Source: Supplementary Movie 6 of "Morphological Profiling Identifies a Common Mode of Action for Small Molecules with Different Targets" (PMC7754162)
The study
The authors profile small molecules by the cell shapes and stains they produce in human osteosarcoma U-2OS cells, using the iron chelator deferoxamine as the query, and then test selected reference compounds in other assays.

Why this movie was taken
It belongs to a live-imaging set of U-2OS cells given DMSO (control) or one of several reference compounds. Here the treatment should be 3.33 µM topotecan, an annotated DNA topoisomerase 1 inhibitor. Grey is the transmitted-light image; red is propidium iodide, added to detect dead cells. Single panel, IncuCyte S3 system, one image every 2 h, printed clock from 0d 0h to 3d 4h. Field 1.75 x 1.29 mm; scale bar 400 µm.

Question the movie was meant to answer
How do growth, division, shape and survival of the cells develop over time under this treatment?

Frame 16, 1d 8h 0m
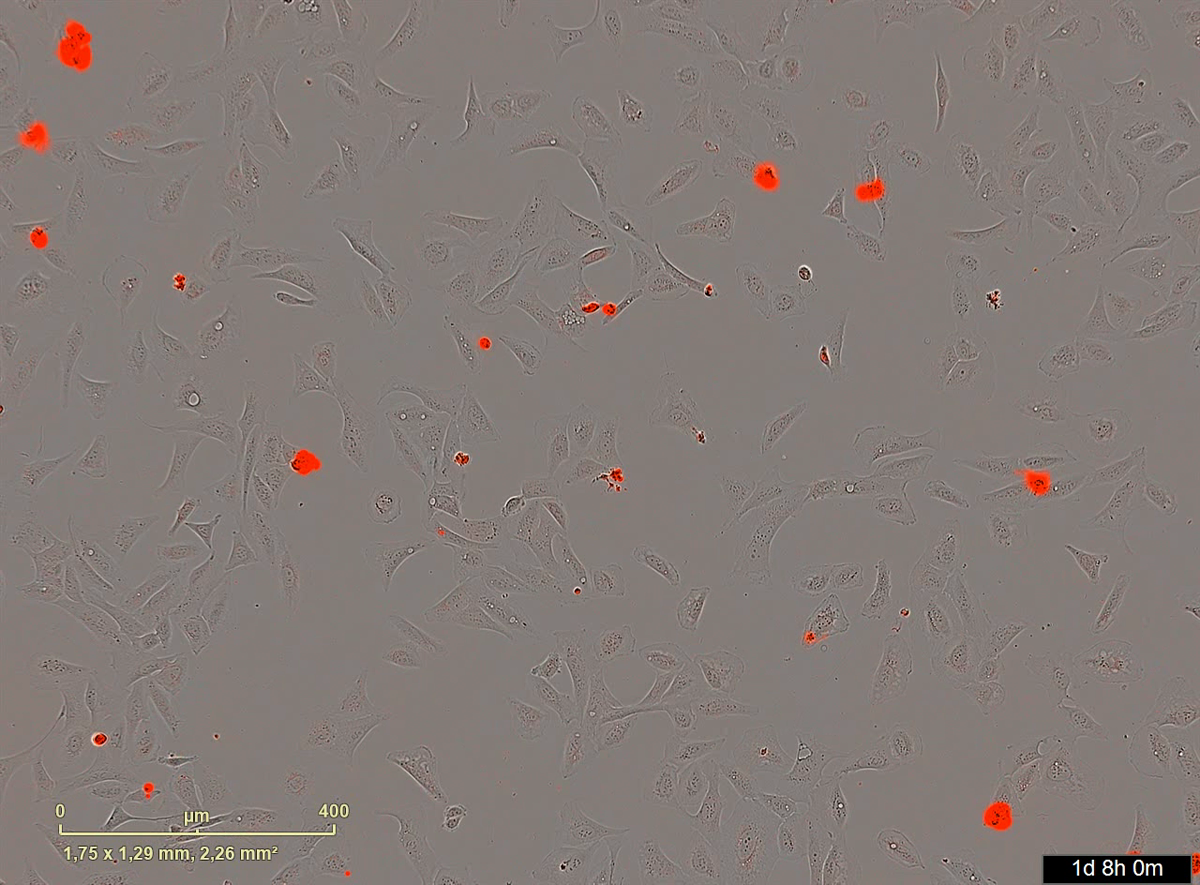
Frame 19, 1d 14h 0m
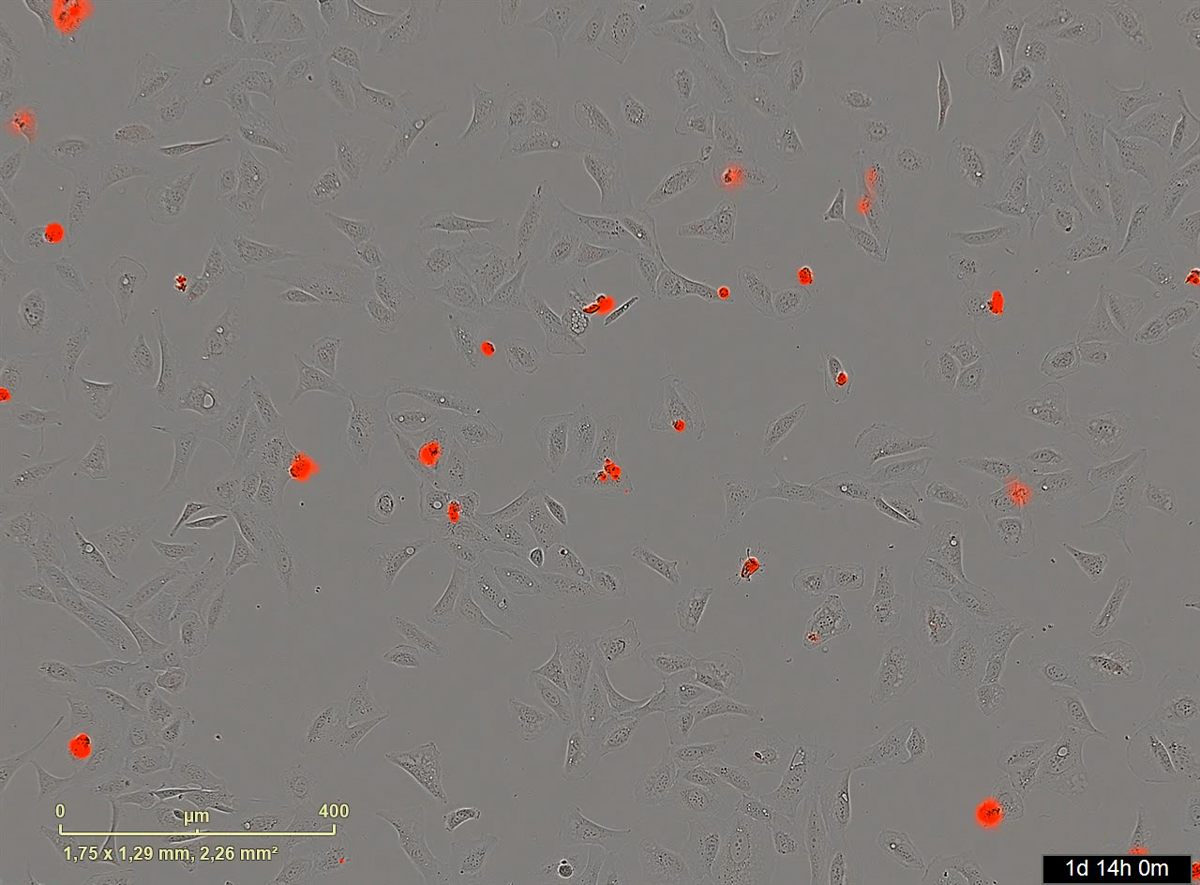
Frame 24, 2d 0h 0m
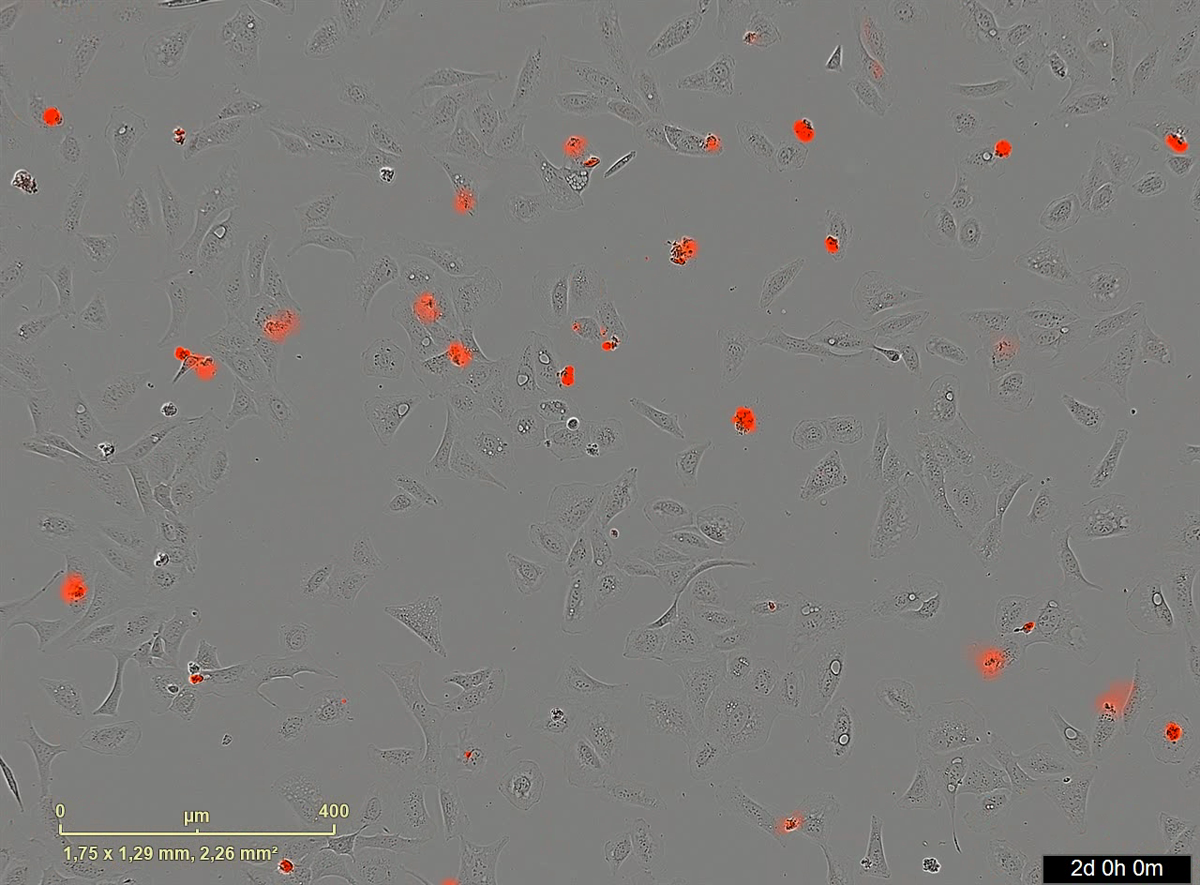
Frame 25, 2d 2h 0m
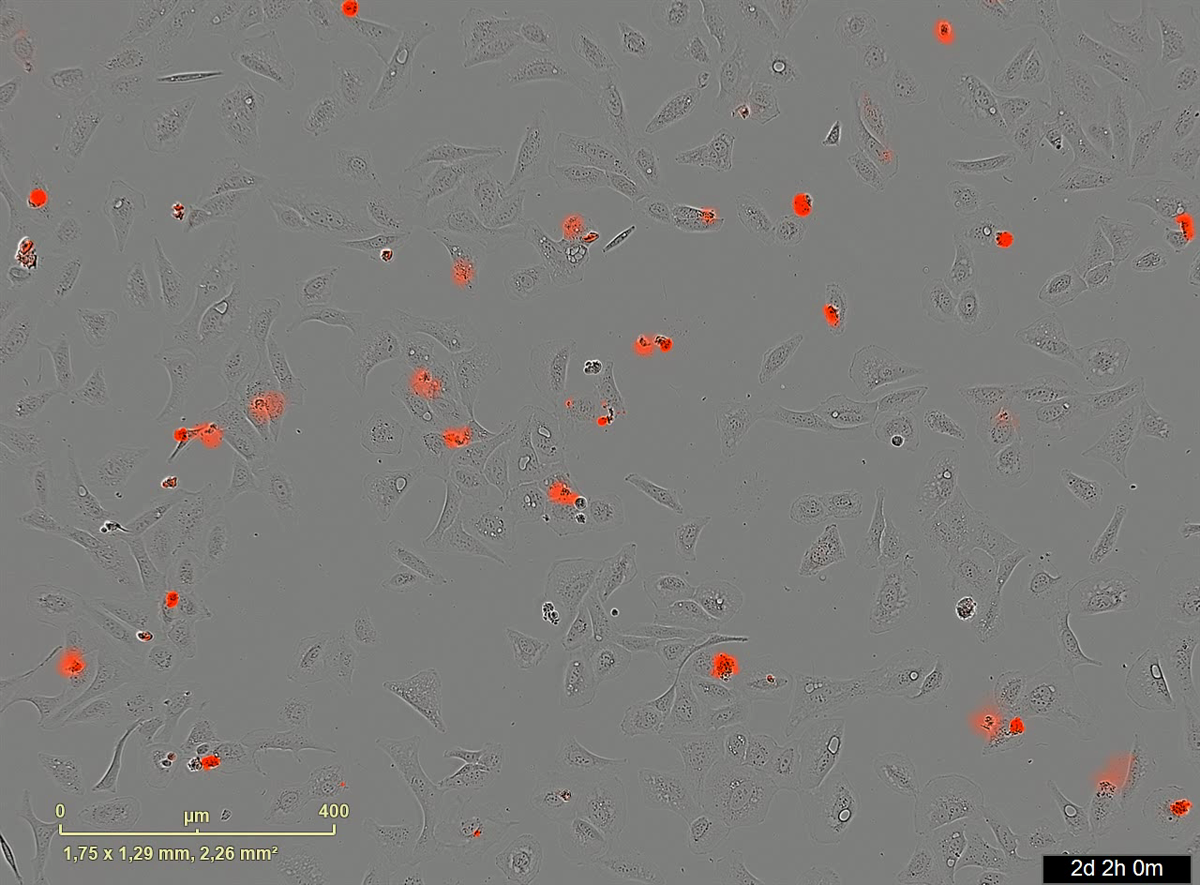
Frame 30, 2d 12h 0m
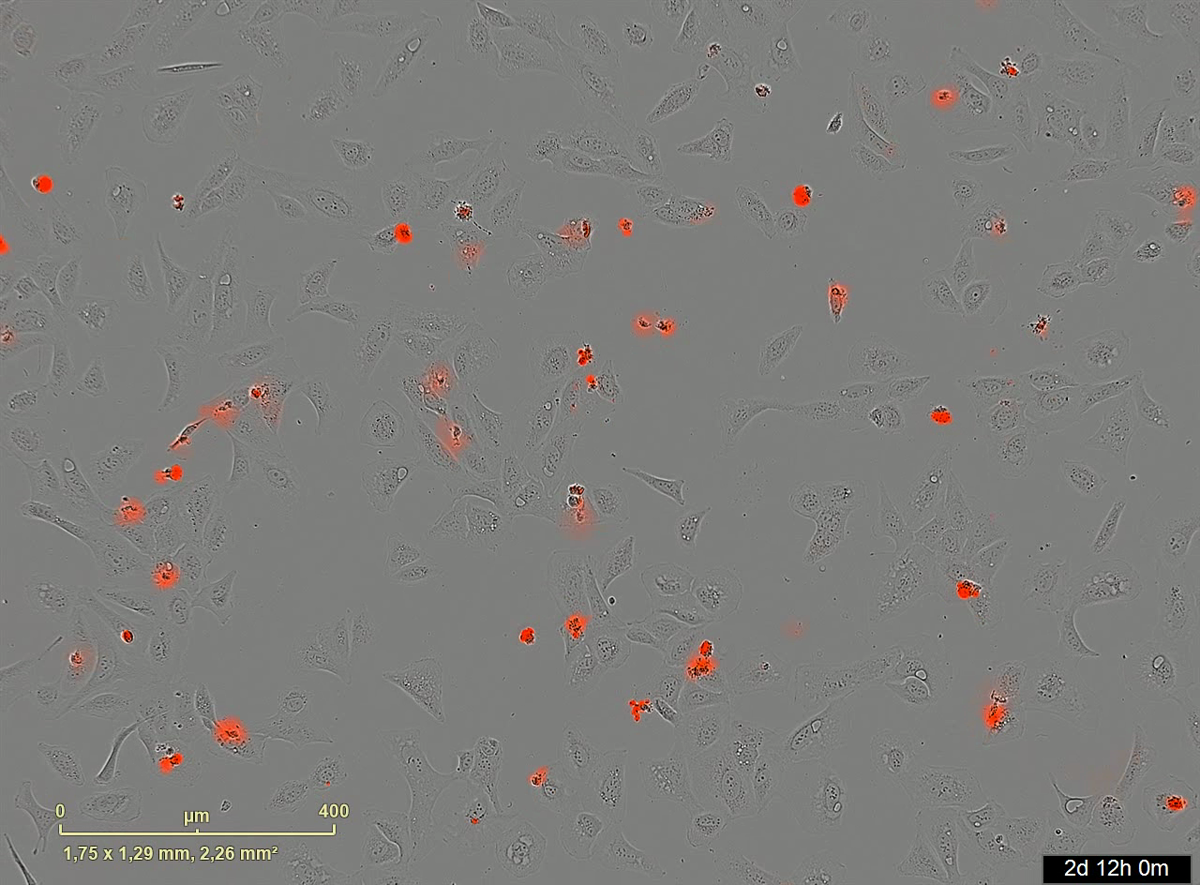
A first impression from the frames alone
Living U-2OS neighbours appear to take hold of corpses and redistribute or clear their propidium iodide-labelled contents. Seen: labelled corpses do not only fade in place. One signal stretches along a neighbouring elongated spread cell (about 1d 8h to 2d 4h), then breaks into faint dots within that cell's outline. Another lies inside a fan-shaped living cell by about 1d 16h to 1d 20h, then becomes smaller and dimmer. A bright corpse near the right edge dims from about 2d 6h, and a granular spread cell with only traces of dye occupies the spot through 3d 4h. A corpse that forms at the tip of a cell process at 1d 6h is drawn in with the retracting cell and stays as granular, weakly labelled material at its end for over a day. Inference: non-professional engulfment and lysosomal digestion by arrested tumour cells. This revises the notes, which explained fading by DNA decay and said there were no phagocytes nearby. It would also make dye area undercount deaths in a biological way. Alternatives are spilled chromatin sticking to a neighbour's surface, or a living cell crawling under a corpse.

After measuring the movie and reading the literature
Dead-cell stain spreads, and neighbours move some
Stained dead cancer cells in this movie swell into a soft halo and fade even with nothing touching them, while a few remains are visibly smeared or carried by living neighbours, which may or may not have swallowed them.

First, what could not be tested. Whether remains are inside a living cell needs z-sections, a membrane or lysosome label, or DNase. None exists here. The one available test, whether corpses touching living cells fade sooner than isolated ones, gave no support (4 isolated, 16 contacted, p = 0.72), with low power and unblinded classes.

What is seen is real. After registration, all four named corpses behave broadly as described. One stain is drawn along the border of two cells, one becomes a fuzzy patch over or under a fan-shaped cell, one leaves a granular clump beside a living nucleus, and one rides on a retracting cell. A fifth is clearest: its residue enters a lone cell's outline and remains with it through rounding and re-spreading. These last three are the only candidates for uptake, 3 of 37 corpses viewed.

Part of the top pair's fading is display: between frames 15 and 20 the red of medium and cells collapses and four corpses dim together. Three compact corpses did not dim then, so display is not everything, and later fading occurs on a steady background.

Neighbours are not required for fading. Five of six isolated corpses spread into a halo or faded; the sixth stayed bright. Conversely, three corpses in contact with living cells stayed bright for at least 16, 26 and 52 hours. The best account is late lysis with spilling of sticky chromatin, which is inferred, followed in some cases by smearing or carrying by motile neighbours, which is seen. Smearing is shown by examples only: strong elongation occurred in 3 of 19 contacted and 0 of 5 isolated corpses, and median shape did not differ. Red dots near faded corpses were raised at 4 hours but not consistently by 12, so they do not show uptake.

The halo and fade also occur in DMSO, doxorubicin and roscovitine, so neither topotecan nor arrest explains them. The source paper shows only confluence and total dye signal. Uptake of ruptured peers (PMC6796833), chromatin expansion in dying tumour cells (PMC10042736) and engulfment by drug-treated tumour cells (PMC9632905) are all known. What remains is a modest caution: in these movies dye area is not a running count of deaths, because stained corpses lose signal and the displayed red scale changes. How much neighbours contribute is unmeasured.

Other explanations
(a) Engulfment and digestion as the main cause of fading: 10-15%. For: residue co-travels with a cell through rounding (track 8). Against: 5 of 6 isolated corpses spread or fade; contacted 39, 89 and 125 stay bright for at least 52, 26 and 16 h; time to dim does not differ (p = 0.72, 4 isolated, 16 contacted). Low power: a moderate contact effect is not excluded, and the trend in the correlation (rho -0.32, p 0.17) is in its favour.
(b) Chromatin adhering to, or overrun by, living cells without uptake: about 45% as the full account of the contact cases. For: bands follow cell borders and cross several cells. Against: tracks 8 and 51, where residue stays with one cell for many hours.
(c) Display scaling as the whole effect: 5%. For: the synchronous drop at f15-20. Against: same sequence after f24.
(d) Corpse leaving focus: under 10%; granules stay sharp within halos.
(e) Bleaching or dye loss: not separable here; could add to fading.

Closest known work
Nearest, opened: PMC6796833, NIH3T3 and L929 cells engulf apoptotic, necroptotic and pyroptotic peers, nearly all after membrane rupture; corpses reach lysosomes; two live cells can rip one apart. Same: homotypic uptake of permeable dead cells. Differs: confocal proof, mouse fibroblasts.
PMC10042736 (opened): apoptotic tumour cells condense, then expand and expel chromatin. Same: resembles step 1. Differs: breast and other lines, Padi4-dependent, untested here.
PMC9632905 (opened): doxorubicin-treated senescent MCF-7 cells engulf neighbours, IncuCyte every 2 h. Differs: prey are labelled untreated cells.
PMC6695441 (opened): 21 normal lines take up necrotic cells. PMC6006149 (opened): treated cancer cells cannibalise live neighbours.
PMC4649531, PMC2360754: abstracts only.
Left as new: only the setting (U-2OS with PI in the medium) and the caution for dye-area readouts. The searches for prior notes on that caution returned mostly irrelevant papers, so its novelty is not established.

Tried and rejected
Against or neutral to engulfment: (i) log-rank, isolated versus contacted, p = 0.72; isolated times 18, 18, 20, 38 h; contacted 10 events at 6-24 h, 6 censored. Classes were set by eye, not blind, and tracks 116, 117 and 129 were put in the contacted group without being viewed; the automatic contact score does not separate the groups well (isolated 0.02-0.24; contacted 51, 56, 69 at 0.20-0.22). (ii) Contact score versus time to dim: rho -0.17, p 0.39 (29 corpses); deaths from f16 rho -0.32, p 0.17. (iii) Aspect ratio: medians alike, 3 of 19 versus 0 of 5 at 3 or more. (iv) Red puncta near faded corpses: above random 4 h after fading (main 12 of 13, DMSO 9 of 10, roscovitine 17 of 19, deferoxamine 5 of 6; doxorubicin 3 of 5, no significant rise), but by 12 h main 5 of 10, DMSO 1 of 3, roscovitine 4 of 13; read as residual halo. Doxorubicin puncta are confounded by the drug's own red fluorescence (established knowledge). Frames 38 and 39 are near-identical.

